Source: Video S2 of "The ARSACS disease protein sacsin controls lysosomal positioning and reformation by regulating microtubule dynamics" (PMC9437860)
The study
Mutations in the gene for sacsin, a very large protein, cause the neurodegenerative disease ARSACS. The authors remove or reduce sacsin in cell lines and neurons, and also use patient fibroblasts, to ask what it does for organelles and the cytoskeleton.

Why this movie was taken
It is the knockout half of a pair with wild-type neurons (Video S1). Cultured cortical neurons from embryonic day 18 sacsin knockout mice were labelled live with LysoTracker (methods: 1 µM for 1 h, then washed), which marks lysosomes. Single panel, one channel, shown as dark signal on a light background. Red arrows mark cell bodies; the paper also refers to neuronal processes. The caption gives 60 frames per min; the printed clock runs from 00:00 to 02:56 (apparently min:s). The file has 354 frames, about twice the number expected, so frames may be repeated. Scale bar 15 µm.

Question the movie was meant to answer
How are lysosomes distributed between cell bodies and processes in neurons without sacsin, and how do they behave over time?

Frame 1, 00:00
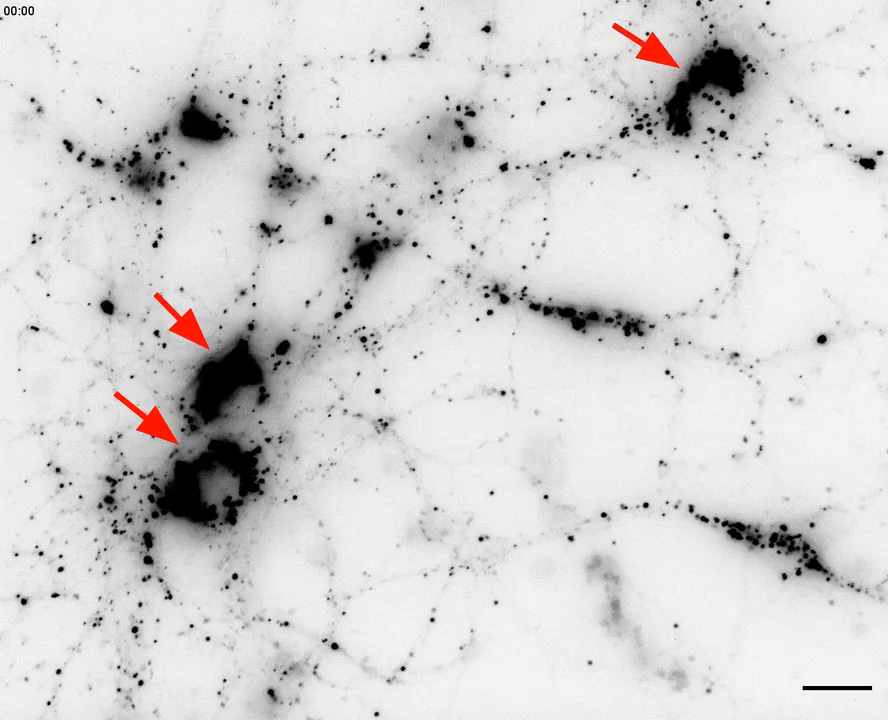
These are cultured cortical neurons from mice lacking sacsin, with lysosomes and other acidic late endocytic organelles marked by LysoTracker, a weak base trapped where the V-ATPase proton pump keeps the lumen acidic. Signal therefore reports acidity and organelle content, not degradative activity. In neurons generally, kinesins carry these organelles outward along microtubules and dynein returns them toward the soma, where most mature, degradative lysosomes reside; distribution reflects the balance of both, plus pausing and tethering. Sacsin loss is known to bundle intermediate filaments and disturb organelle placement, so the movie asks whether that balance is altered.

At the start, the arrowed neurons hold most of their acidic organelles in the soma, packed so densely around the nucleus that individual lysosomes merge; in the lowest arrowed cell they ring a pale nucleus. This signal is saturated, so organelle number cannot be judged there. The processes are not empty: small puncta line thin neurites like beads, and larger ones crowd near the somata. Two elongated structures, either spindle-shaped cells or thick processes, contain separately resolved lysosomes. The somatic crowding could reflect sacsin loss, but healthy neurons also concentrate lysosomes there, so the wild-type movie is needed. One frame cannot show which organelles move.

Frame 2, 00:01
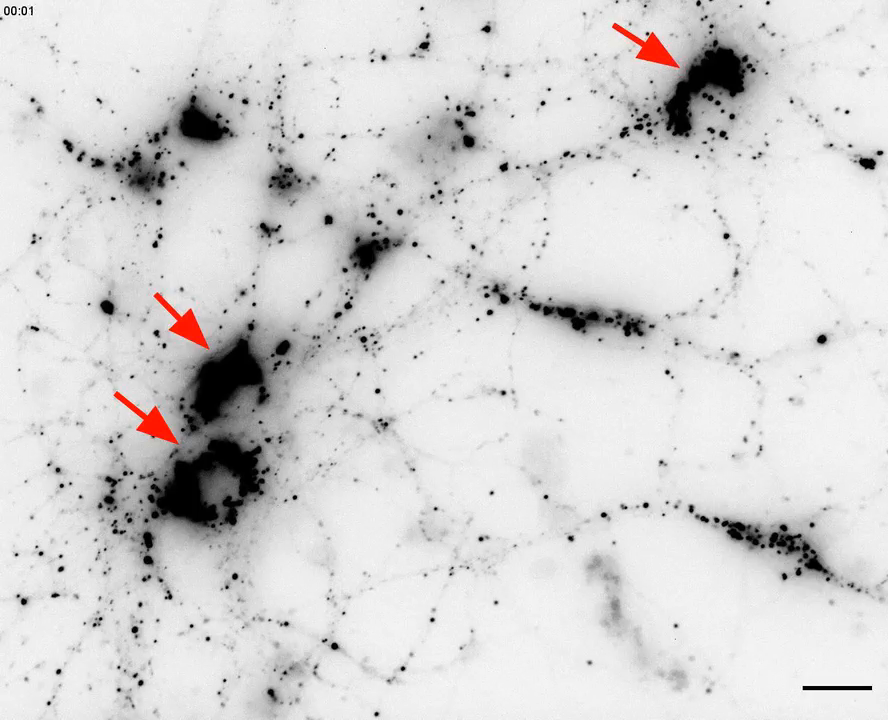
Over about one second, the lysosomes keep their arrangement: the packed somatic pools, the nuclear ring in the lowest arrowed neuron and the larger organelles beside it all hold their positions, and no punctum can be followed making a clear run along a neurite. In other neurons, motor-driven lysosomes typically travel at roughly 0.5 to 2 µm per second, so an organelle in a fast run should already have shifted by about its own diameter. The larger resolved organelles are therefore probably paused, tethered or only jiggling at this moment.

That does not point to a sacsin-dependent transport defect. Neuronal lysosomes normally spend much of their time stationary between runs, slow movement would not show over one second, and movement inside the saturated somata is hidden. Longer intervals are needed to separate pausing from lasting immobility.

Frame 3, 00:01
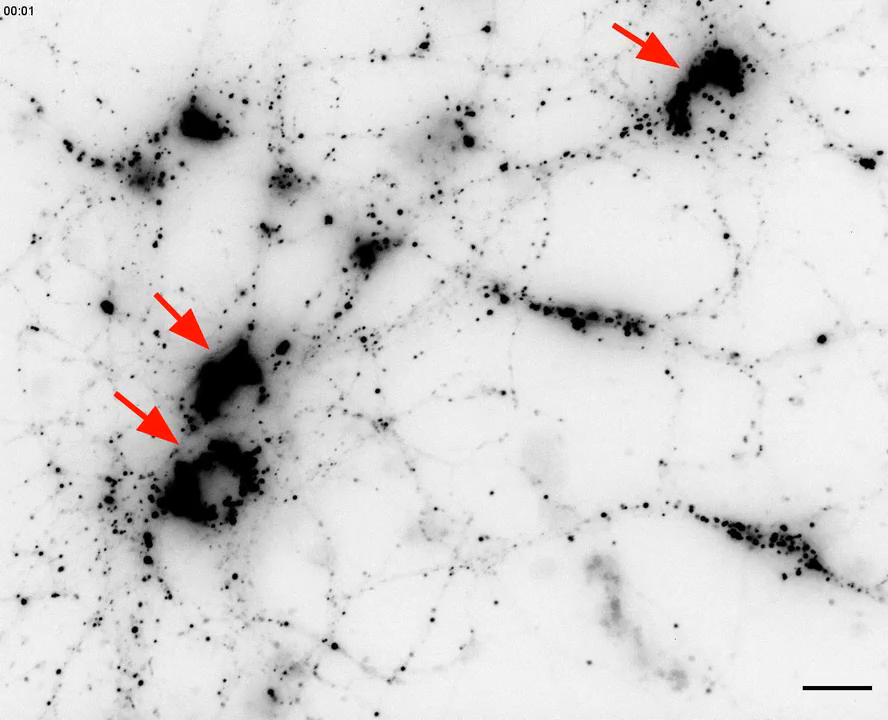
The neurons' acidic organelles show no detectable change here: the packed somatic lysosomes, the separate organelles beside the arrowed cell bodies and the beaded puncta along neurites all keep the same positions. Both frames carry the same clock time, and the file holds about twice the expected number of frames, so this is probably one exposure shown twice.

The match therefore says nothing more about whether these lysosomes are paused, tethered or immobile without sacsin, and it should not be added to the stillness seen over the previous second.

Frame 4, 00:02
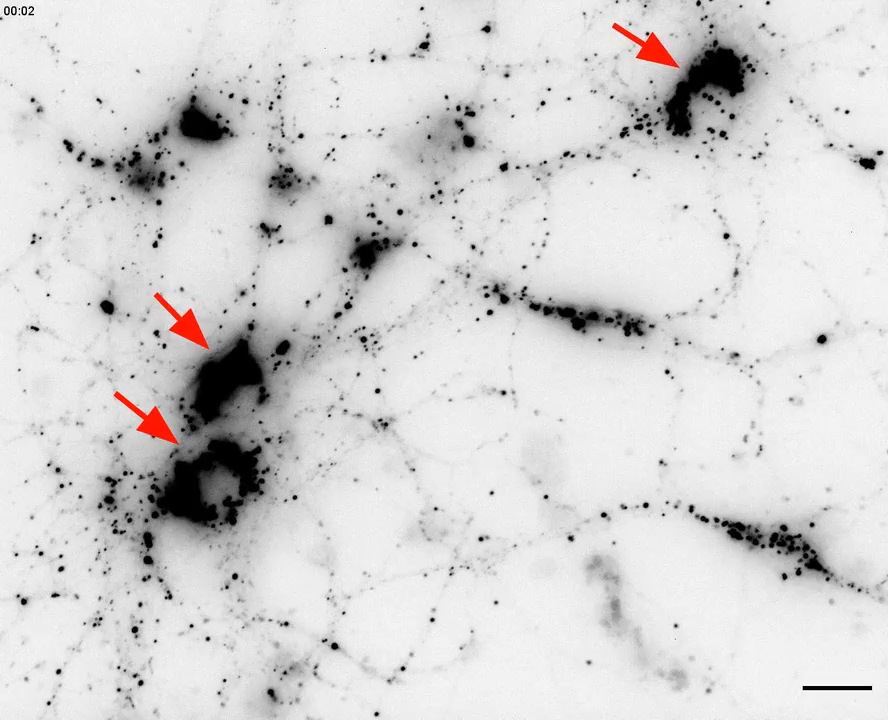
The neurons' resolved lysosomes are almost all staying put. With the clock now advanced, this is probably a new exposure, so the stillness counts as fresh evidence. The large organelle beside the middle arrowed soma, the cluster next to the neighbouring cell body and the row of puncta leading into that arrowed cell keep their spacing. Only about 1% of the organelles that can be followed have shifted by more than 0.3 µm. One isolated punctum, on a faint process below the neurite network, creeps about 0.2 µm in a single direction, which is steadier than jiggling.

Across about two seconds since the start, a lysosome in a sustained run at 1 µm per second would have moved about 2 µm, enough to break the beaded patterns, and none is seen doing so. Most visible organelles are therefore probably between runs, held by docking to microtubules or actin, by opposing motors, or by crowding. Slow transport at 0.1–0.2 µm per second would still hide in an interval this short. Altered filament networks without sacsin could add to the hold, but ordinary pausing fits equally well. The merged somatic pools still hide any internal movement.

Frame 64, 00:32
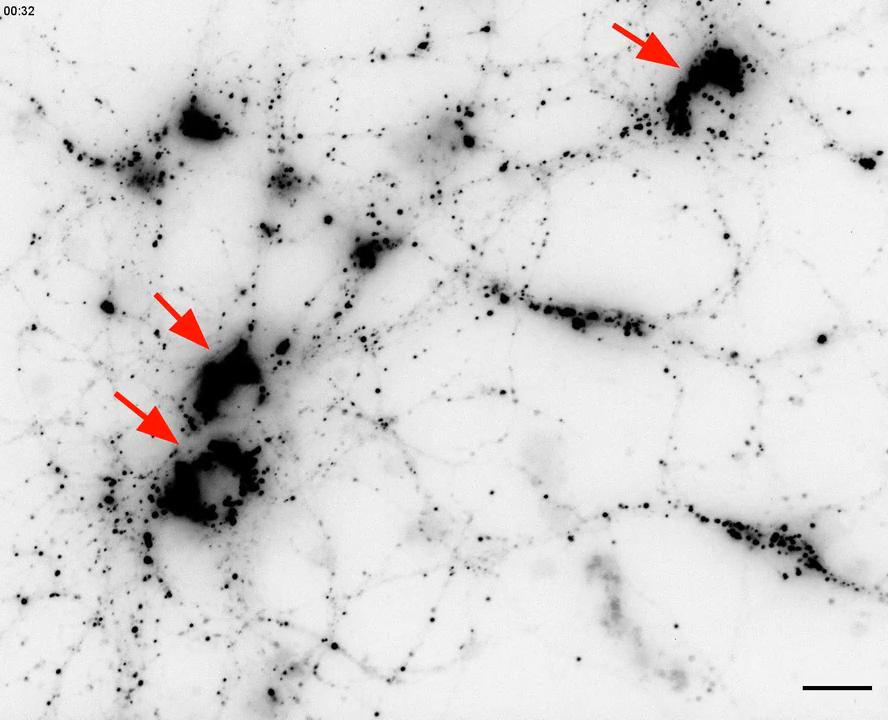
The neurons move a few lysosomes over several micrometres while holding almost all the rest in place. The packed somatic pools, the nuclear ring in the lowest arrowed cell and the oval organelle beside the middle arrowed soma remain where they were, and only about 2% of the organelles that can be followed end the half minute more than 1 µm from where they began. A sustained run at 1 µm per second could have covered about 30 µm, so docking, crowding or balanced opposing motors explains this stillness better than a brief pause.

The exceptions move in a directed way. One well-resolved lysosome leaves a cluster at a neurite branch point and travels about 6–7 µm along the process toward the middle arrowed soma, at roughly 0.3 µm per second in its first bout, then stops. The isolated punctum slides about 2.5 µm, fastest at about 0.5 µm per second, and stops by about 00:12; a faint process lies beneath it. Neighbouring organelles do not shift with these two, which favours motor-driven movement over drift or a swaying neurite. The travelling organelle is not one of the smallest, so mobility does not simply follow size. Microtubule polarity is unmarked, so movement toward the soma cannot be assigned to dynein. No net redistribution shows.

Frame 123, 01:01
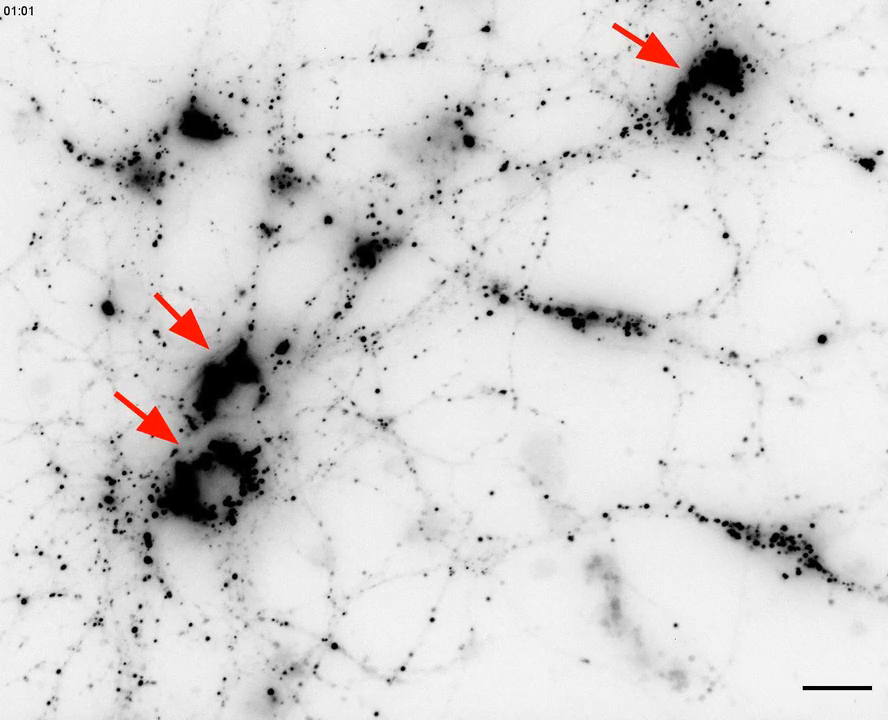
The neurons keep most lysosomes in place after a minute while single organelles still travel both ways. The somatic pools, the nuclear ring in the lowest arrowed cell and the large organelles beside the somata hold position, and the lysosome that had moved toward the middle arrowed soma now pauses for the whole interval. Meanwhile a faint organelle beside the lowest arrowed soma runs about 5–6 µm toward it at roughly 0.3 µm per second, passing a stationary lysosome. The isolated punctum starts back along its process and has covered about 1.6 µm of the return at 01:01, where it looks smeared because it is moving during the exposure. A reversal on one faint track is what opposing kinesin and dynein would produce, although a mobile tether could do the same.

An acidic organelle at the edge of the lowest soma also draws out a thin tail from about 00:38 and shortens again by about 00:55. This could be a lysosome stretching along a microtubule, or smaller organelles aligned in a fine process.

The somatic pools have not dispersed, but their signal is weaker: the saturated part of the middle pool is about a fifth smaller, and organelles in the upper elongated structure separate more clearly. Bleaching could do this; light-induced loss of acidity or a focus change could contribute.

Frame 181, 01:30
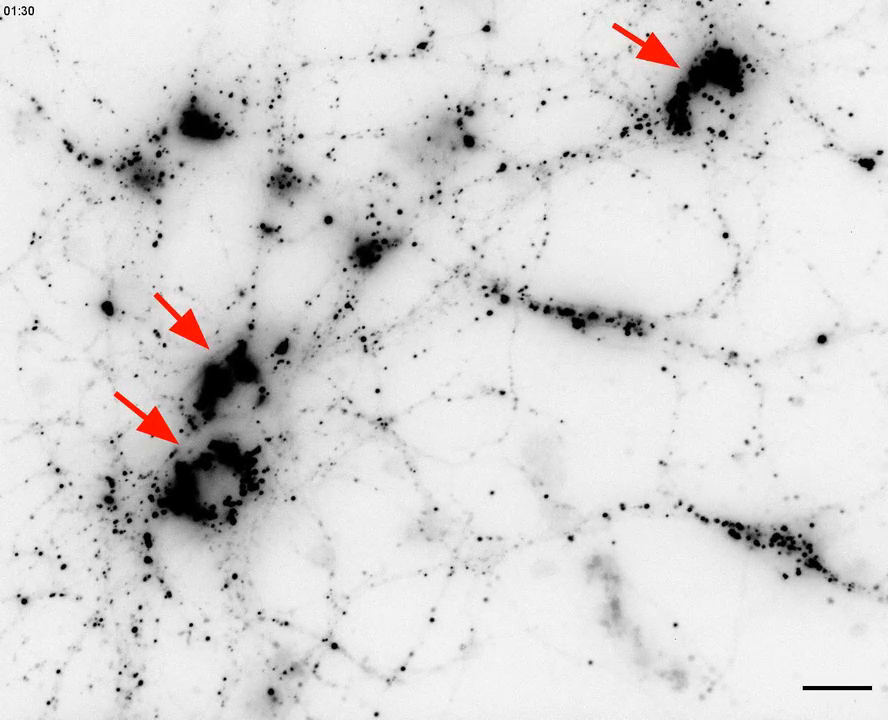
The middle arrowed neuron now shows structure inside its crowded lysosome pool: what looked like one mass at 01:01 has a notch dividing it into two lobes from about 01:25, and it persists from 01:29 to 01:30, so it is more than flicker. The lobes keep roughly their former outer limits, and no stream of organelles leaves them. Fading below saturation probably exposes a gap between lysosome clusters, although a small rearrangement within the soma or a focus change could contribute.

Single lysosomes continue to move around this stable framework. In the neurite network beside this neuron, one goes about 4–5 µm toward a neighbouring, unarrowed cell body, reverses briefly on the way and joins a stationary row. The lysosome paused on the process leading to the middle soma slips about 1 µm back, returns, and sets off toward the soma again at about 01:29. The isolated punctum completes its return by about 01:05 and comes to rest within a fraction of a micrometre of its original place, compact again. Pauses, reversals and restarts of this kind are typical of organelles carrying both kinesin and dynein, but the motors are not reported here.

Retention of the large organelles now extends to a minute and a half: the oval body beside this soma and the nuclear ring in the lowest arrowed cell stay in place, and the soma–neurite distribution shows no net shift.

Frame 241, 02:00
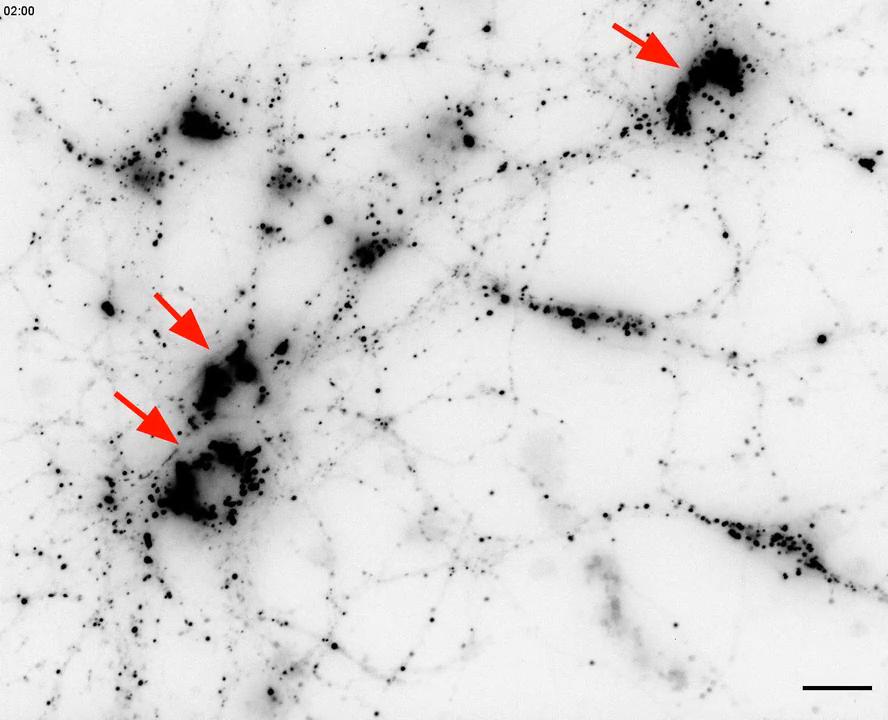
The sacsin-null neurons carry several lysosomes over micrometres in this half minute, in different directions. One in the fan of processes beside the lowest arrowed soma moves about 6–7 µm away from that soma, fastest at roughly 0.4 µm per second. The lysosome on the process leading to the middle arrowed soma advances about 4 µm more toward it, and another approaches an unarrowed cell body. Movement in both directions explains why these runs leave the overall distribution unchanged; whether any one is kinesin- or dynein-driven cannot be read without microtubule polarity.

At the edge of the lowest soma, a compact acidic spot stretches from about 01:51 into a thin streak 4–5 µm long and keeps its place from 01:59 to 02:00, so motion blur of one fast lysosome is unlikely. It lies on the same line where a tail was drawn out near 00:45. A lysosome could have stretched into a tubule, as motors pulling along microtubules do in other cells, but small organelles lined up in a fine process would look the same.

Elsewhere the balance holds: after two minutes the nuclear ring, the two-lobed pool and the large organelles beside the somata remain in place. More organelles separate at the margin of the nuclear ring as haze weakens, which fits fading better than dispersal. Whether somatic crowding exceeds wild type cannot be read from this movie.

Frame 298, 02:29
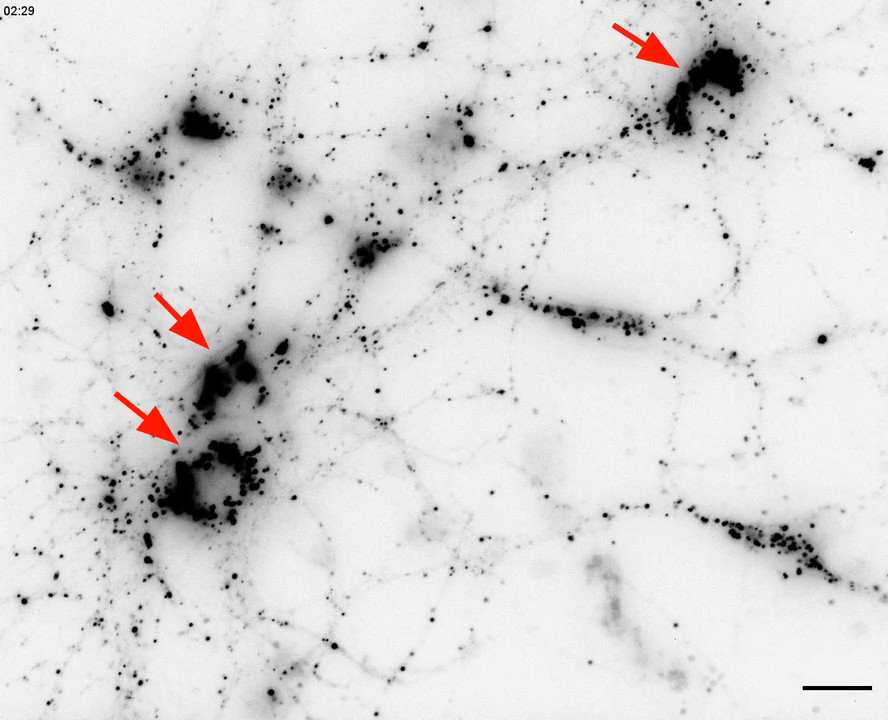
The thin acidic streak beside the lowest arrowed soma was temporary: it persists until about 02:18, then shortens, and by about 02:23 a compact spot sits at its end nearer the arrow tip, with only faint small spots along the rest of the line. Stretching and recoil of one organelle, or a tubule that retracted or broke up, would give this sequence; a row of small organelles dispersing along a fine process is still possible. A focus change is less likely because neighbouring organelles remain equally sharp.

The travelling lysosomes finish their runs. The one moving out through the fan of processes covers about 6 µm more in two bouts and stops. The one that left the branch point now rests closer to the middle arrowed soma, about 14 µm along the process from where it began, and the one approaching the unarrowed cell body reaches its lysosome cluster. Long displacement without sacsin is therefore possible, but built from slow bouts separated by pauses.

The large pools behave differently. After two and a half minutes the nuclear ring, the oval organelle beside the middle soma and the large organelles in the process below the ring all remain in place. The gap between the middle neuron's lobes is clearer, while their spacing has not widened, so it comes from fading rather than separation of the clusters.

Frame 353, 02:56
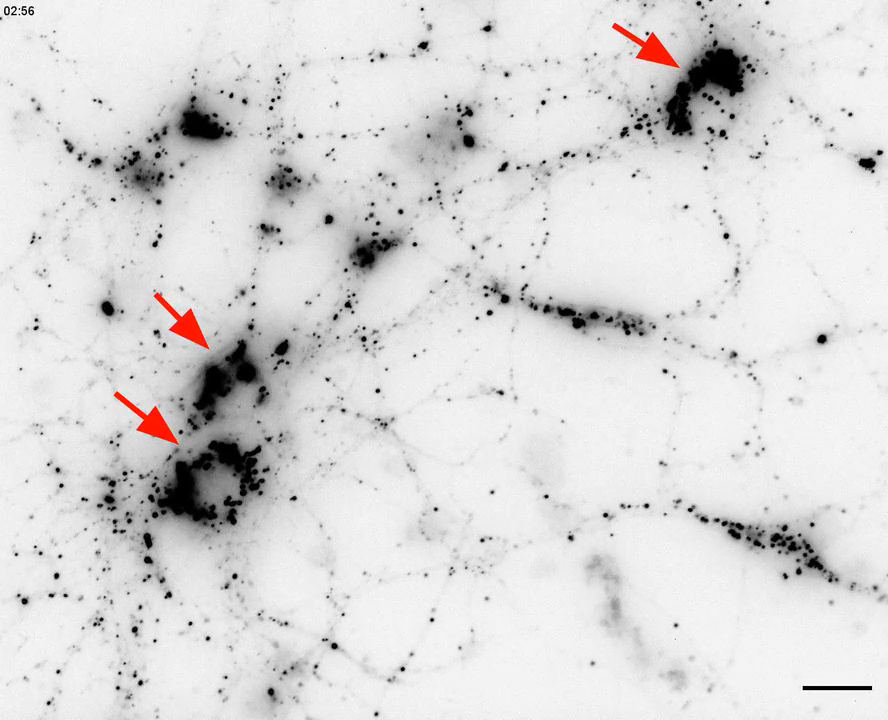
The sacsin-null neurons end the movie with much the same lysosome distribution they started with: dense pools in the somata and scattered small organelles in the processes. Over these last 27 seconds, the nuclear ring, the oval organelle beside the middle soma and the crowded organelles in both elongated structures hold position, and the lysosomes that had made long runs toward the middle soma and through the fan of processes stay parked. At the edge of the lowest soma the compact acidic spot slides about 2 µm outward and briefly draws out again near 02:45, so this site remains active. About 1.5% of followed organelles still shift by more than 1 µm in half a minute, close to the 2% at the start, which argues against a gross arrest by light damage.

The gap in the middle neuron's pool keeps lightening without the clusters moving apart, which supports fading as the reason it appeared. The fading is uneven: the haze around the middle soma has lost about a quarter of its signal since the start, around the topmost arrowed soma about a tenth. Uniform bleaching alone does not explain that difference; local focus or loss of acidity may contribute.

Individual lysosomes inside the saturated pools cannot be followed and could exchange unseen. Docking, crowding or balanced motors probably kept most resolved organelles in place. Lysosomes still populate neurites and travel along them without sacsin, but only comparison with wild-type neurons can show whether somatic accumulation or reduced movement is caused by its loss.

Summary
Neurons set lysosome position by balancing kinesin-driven outward transport, dynein-driven return, pausing and tethering. In these sacsin-null neurons, acidic organelles started densely packed in the somata, with smaller ones beaded along processes (00:00), and this distribution persisted to 02:56. The nuclear ring in the lowest arrowed neuron and the large organelles beside the somata stayed in place, though saturation hides movement within the pools.

Only about 2% of resolved organelles shifted by more than 1 µm in half a minute, but some of these made real journeys. One left a branch-point cluster and advanced about 14 µm toward the middle soma in slow bouts (00:04–02:20); another moved about 13 µm outward through processes beside the lowest soma (about 01:22–02:28). An isolated punctum slid 2.5 µm along a faint process, rested, and returned (00:00–01:05). Directed runs averaged roughly 0.2 µm per second, rarely approaching 0.5, and went both ways, so there was no net flow. Faster or fainter organelles could have been missed at one exposure per second. At the edge of the lowest soma an acidic organelle repeatedly drew out into a thin streak and shortened (about 00:45, 02:00 and 02:45). The middle neuron's pool resolved into lobes from about 01:25 as its signal weakened, without the lobes moving apart.

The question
The movie answers partly. Without sacsin, the arrowed neurons concentrate acidic organelles around their nuclei, while many smaller ones still populate the processes (00:00). That distribution remains at 01:01, 02:00 and 02:56: most resolved organelles stay put, and a minority travel in either direction. Processes are therefore not emptied, transport is not abolished, and no net redistribution appears within three minutes. Saturated somata prevent counting, and LysoTracker reports acidity, not lysosome identity or degradation.

The wild-type movie (Video S1) also shows a saturated soma, with lysosomes lining thick and thin processes, so somatic crowding alone is not a mutant sign. Its directed runs have similar speed, but away from somata about 6% of organelles shift by more than 1 µm in half a minute, against about 2% here. This is one field of each: the wild-type field is mostly processes, with one soma at its edge. The difference is therefore suggestive, not proof that sacsin loss reduces movement or increases perinuclear crowding. In patient fibroblasts, Lamp2-positive puncta do cluster within abnormal vimentin accumulations (PMC5886247).

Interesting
The three arrowed pools fade unequally (00:00 versus 02:56): saturated area falls by about 58% in the middle neuron, 36% in the lowest and 13% in the topmost. The unsaturated haze around them follows the same order, so unequal saturation is not the whole reason, and the wild-type field does not fade. Bleaching, focus and loss of acidity all remain possible. Confidence is high for the unequal fading, low for any cause. Unsaturated ratiometric pH imaging with a light-dose series would separate them.

The recurring streak beside the lowest soma could be a lysosome being stretched and recoiling, or organelles aligned in a fine process. Its return to a compact spot on the same line favours the first. Confidence is high that it was real, low to moderate that it was a tubule. Faster super-resolution imaging of LAMP1 with a membrane marker could decide.

The moving lysosomes pause, reverse and restart while neighbours stay fixed, which favours opposing motors over a swaying neurite. Confidence in the motion is high, in motor involvement moderate. Tracking them with tubulin polarity and membrane labels, then acutely inhibiting dynein or depolymerising microtubules in both genotypes, would test this.

